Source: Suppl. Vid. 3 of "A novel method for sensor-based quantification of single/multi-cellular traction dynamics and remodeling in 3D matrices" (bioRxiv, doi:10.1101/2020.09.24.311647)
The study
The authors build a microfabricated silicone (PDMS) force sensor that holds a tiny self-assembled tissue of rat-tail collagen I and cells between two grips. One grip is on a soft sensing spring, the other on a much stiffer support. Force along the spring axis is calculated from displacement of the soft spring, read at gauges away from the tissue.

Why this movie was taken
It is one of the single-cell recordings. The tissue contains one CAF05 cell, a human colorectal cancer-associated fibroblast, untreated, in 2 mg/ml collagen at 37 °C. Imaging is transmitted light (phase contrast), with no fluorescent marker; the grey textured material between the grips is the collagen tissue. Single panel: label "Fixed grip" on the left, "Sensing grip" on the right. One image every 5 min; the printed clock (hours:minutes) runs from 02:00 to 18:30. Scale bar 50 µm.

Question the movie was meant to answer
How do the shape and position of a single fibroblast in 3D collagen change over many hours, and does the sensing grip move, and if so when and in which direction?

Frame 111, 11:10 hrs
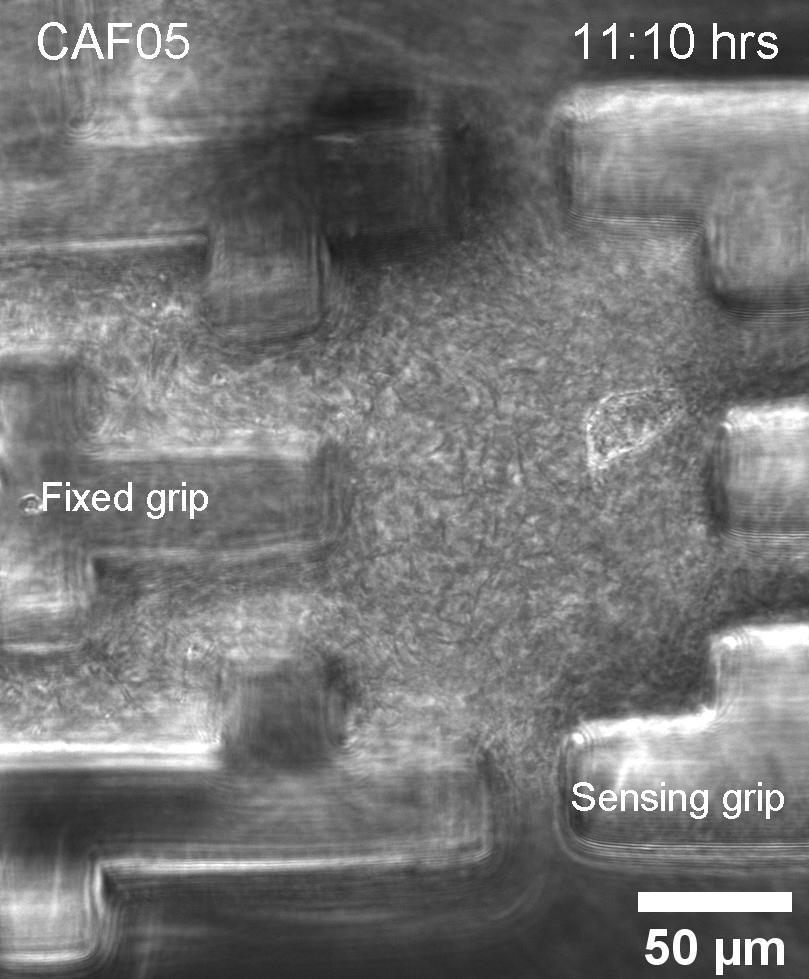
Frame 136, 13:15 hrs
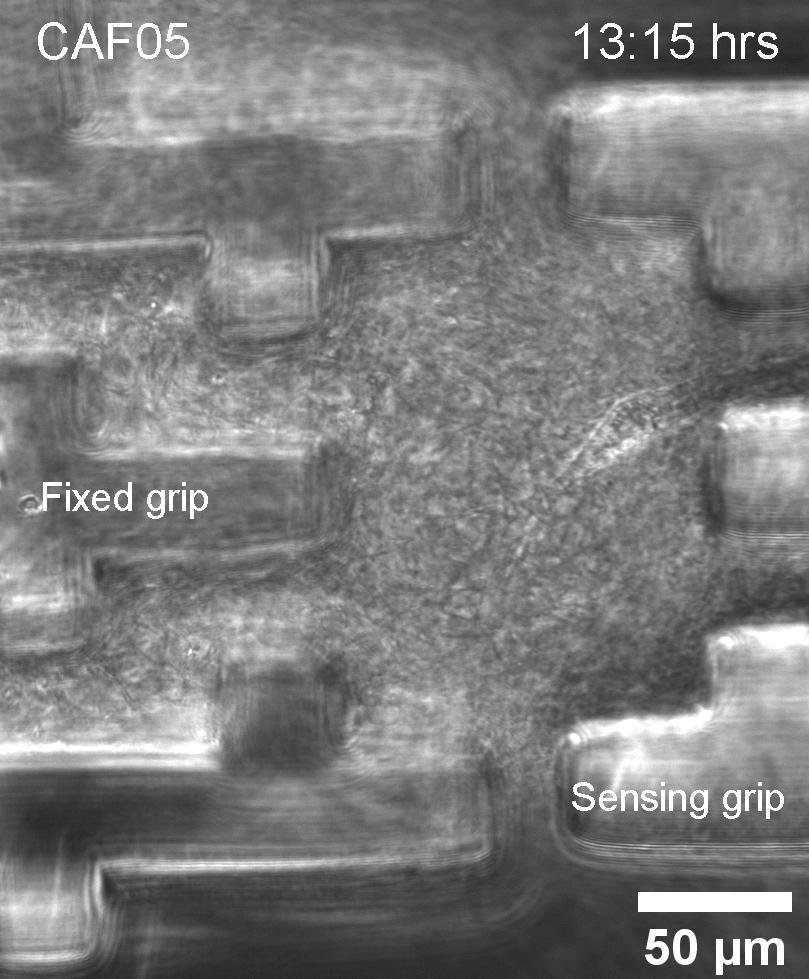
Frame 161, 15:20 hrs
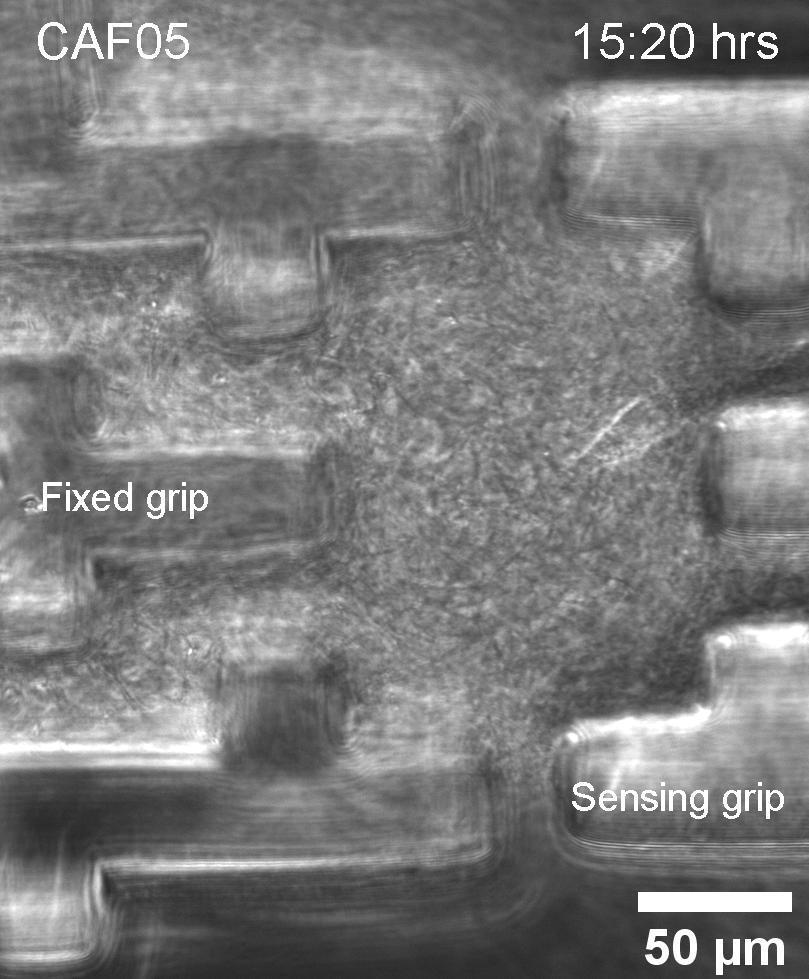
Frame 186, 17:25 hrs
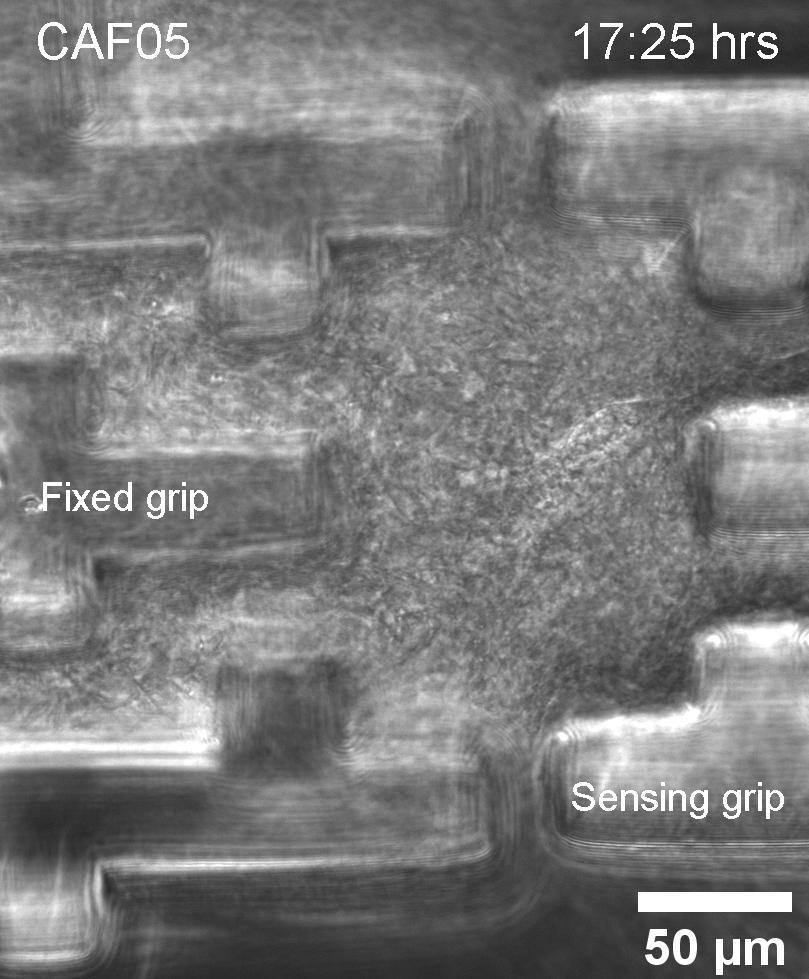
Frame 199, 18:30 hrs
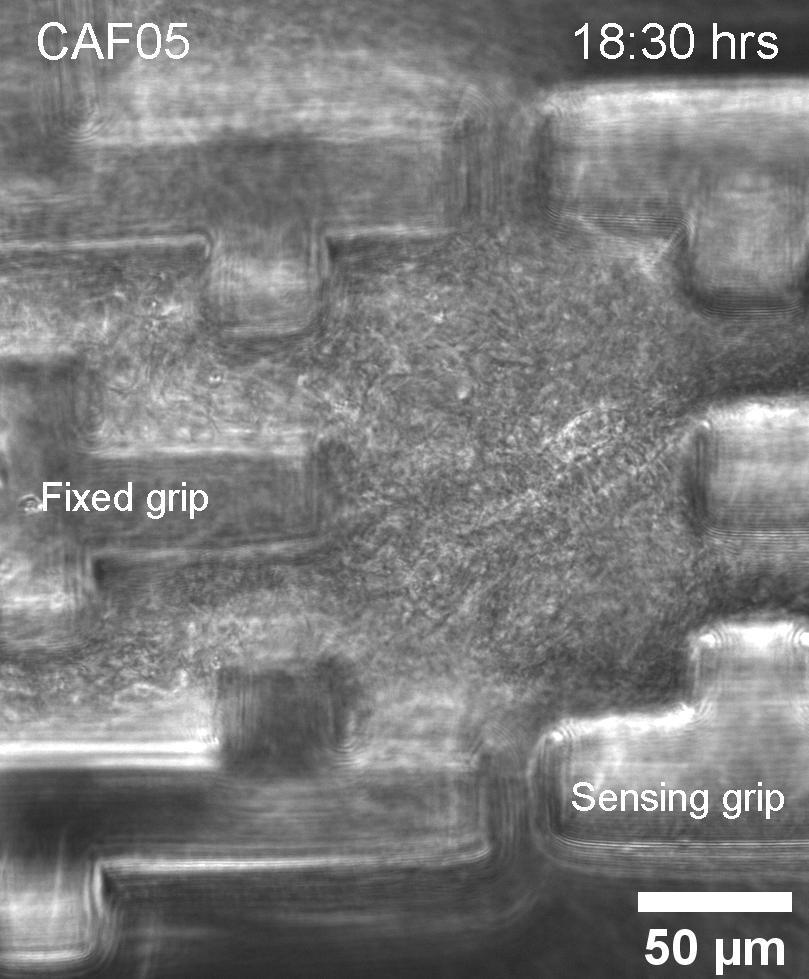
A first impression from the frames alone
A stable spindle exists more than three hours before the strong pull, which starts as the far end extends. Seen: the cell is a spindle by 12:35 and keeps its axis. The grip stays on a plateau from about 13:15 to 15:20 and moves quickly only from about 16:00, when the far end lengthens into the collagen. Established: fibroblast traction depends on adhesion strength, myosin activity and how many fibrils are engaged, not on shape alone. Inference: polarity may be necessary but insufficient, and a threshold event such as fibril recruitment, straightening of slack fibrils or adhesion maturation could switch tissue-scale force on. The sudden start after hours of near standstill suggests a strain-stiffening or percolation step more than a gradual ramp.

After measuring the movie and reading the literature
Fibroblast pulls in two steps, not one
In the one cell filmed, a fibroblast in a collagen strip tugged on the force sensor as it became spindle-shaped, held for about three hours, then pulled much further as its far end lengthened, so the late pull was not the first switching-on of force.

This is one cell in one movie. Three tests that the threshold idea needs are missing: replicate single-CAF tissues do not exist here, nothing marks myosin or adhesions, and collagen strain after 16:05 could not be read because the texture decorrelates.

The first reader saw a fibroblast become a stable spindle, wait over three hours with the sensor still, then pull suddenly, and proposed a threshold in the collagen network. Much of the description holds. The cell is a spindle by 12:35 and keeps its axis. The corrected grip moves 0.03 µm/h at 13:15-15:20 and 3.67 µm/h at 15:45-16:40, and the cell's far edge advances about 11 µm from about 16:00 (by eye). Sustained grip onset is 16:05, so neither can be said to lead.

What fails is 'only'. As the spindle forms the grip steps at 1.95 µm/h. Its step score, 0.80 µm, exceeds all 54 overlapping control windows, whose maximum is 0.42 µm. Lower-left collagen moves 1.48±0.09 µm toward the cell in the same hour, against 0.16 µm in the upper collagen and at most 0.67 µm in four control windows. A working load path therefore existed three hours before the strong pull. The reader's refuting result, force starting with spindle formation, occurs in this very cell, though the larger part of the force comes later.

Evidence for the reader's idea also exists. At 13:55-15:45 lower-left collagen creeps 0.59±0.06 µm toward the cell, upper collagen -0.17 µm, and the grip changes 0.14 µm. That could be slack take-up. But most occurs before 14:50, creep under held tension is ordinary, and at 08:20-10:10 a non-directional drift of 0.67 µm appears. Fig. 5D shows a multi-CAF tissue stiffening smoothly with no slack zone at zero strain, but that is another tissue.

Against my own two-step reading: the second step is 3-5 times larger and may have another cause, and published force creeps up from about 5 h. The same early rise, and a round-looking 3T3 cell at about 15 nN, argue against polarity being necessary, with possible sensor settling in the 3T3. My 3T3 grip tracking failed.

The paper already plots the course: Fig. 4B labels the 12.5 h step 'rise' and the plateau 'homeostasis', and the text links elongation at 12-15 h to force spikes. Cell-free noise stays within ±1 nN. New here is only a collagen displacement measurement in one cell. Stepwise contraction with a holding period is the best description; its mechanism is untested.

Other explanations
(1) Network threshold (slack take-up, strain-stiffening, percolation). For: directional collagen creep of 0.59 µm at 13:55-15:45 with grip change of only 0.14 µm; sharp late rise; Fig. 1G draws wavy fibres between cell and grips. Against: collagen and grip moved together at 12:00-12:55, so the load path already worked; most creep came before 14:50, over an hour before the pull; a control window drifted by as much (0.67 µm, though not directionally); multi-CAF tissue has finite stiffness at zero strain and stiffens smoothly (Fig. 5D). The direct test, collagen strain after 16:05, failed. About 12%. (2) New fibre recruitment or adhesion maturation at the far end as cause of the second step. For: coincidence. Against: order unresolved; earlier granules without force. Compatible with the main reading; as a separate cause about 13%. (3) Drift, refocus or sensor artefact. Against: steady fixed grip, agreeing sensing windows, cell-free noise within ±1 nN (Suppl. Fig. 2) versus steps of about 5 and 25 nN. About 3%. (4) Polarity necessary for force. Against: about 10 nN before the stable spindle here, about 15 nN in the round-looking 3T3; early 3T3 rise may include settling. About 2%.

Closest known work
Nearest is the source paper (10.1101/2020.09.24.311647, passages read): same cell, same steps and plateau. Left as new: only collagen displacement during the first step and plateau, and far-end timing, in 1 cell. PMC7374753 (opened, passages read): elongated fibroblasts send protrusions onto further fibres, then pull within minutes; similar idea, but lateral protrusions on suspended synthetic fibres. PMC6478854 (opened, passages read): contracting myofibroblasts deform 2 mg/ml collagen far beyond the cell; no tissue-scale force step. Search abstracts only, not opened: PMC3316584 (3D traction from bead displacement), PMC13738475 (force oscillations of about 30 min in fibroblast spheroids), PMC4348423 (cell-free collagen strain-stiffening). My searches found no report of a percolation-set delay in a single cell; they were limited.

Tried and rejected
Collagen strain after 16:05: decorrelated, scattered vectors, not used; an apparent higher grip-to-collagen ratio there was dropped. Automatic far-tip length was too noisy; the edge was read from a kymograph. A first kymograph lay off the cell. 3T3 grip tracking had low correlation and did not follow Fig. 4A; not a replicate. The plateau creep was first given as 0.75 µm; a re-run with control windows gave 0.59-0.63 µm and showed 0.67 µm non-directional drift at 08:20-10:10, so its weight was lowered.

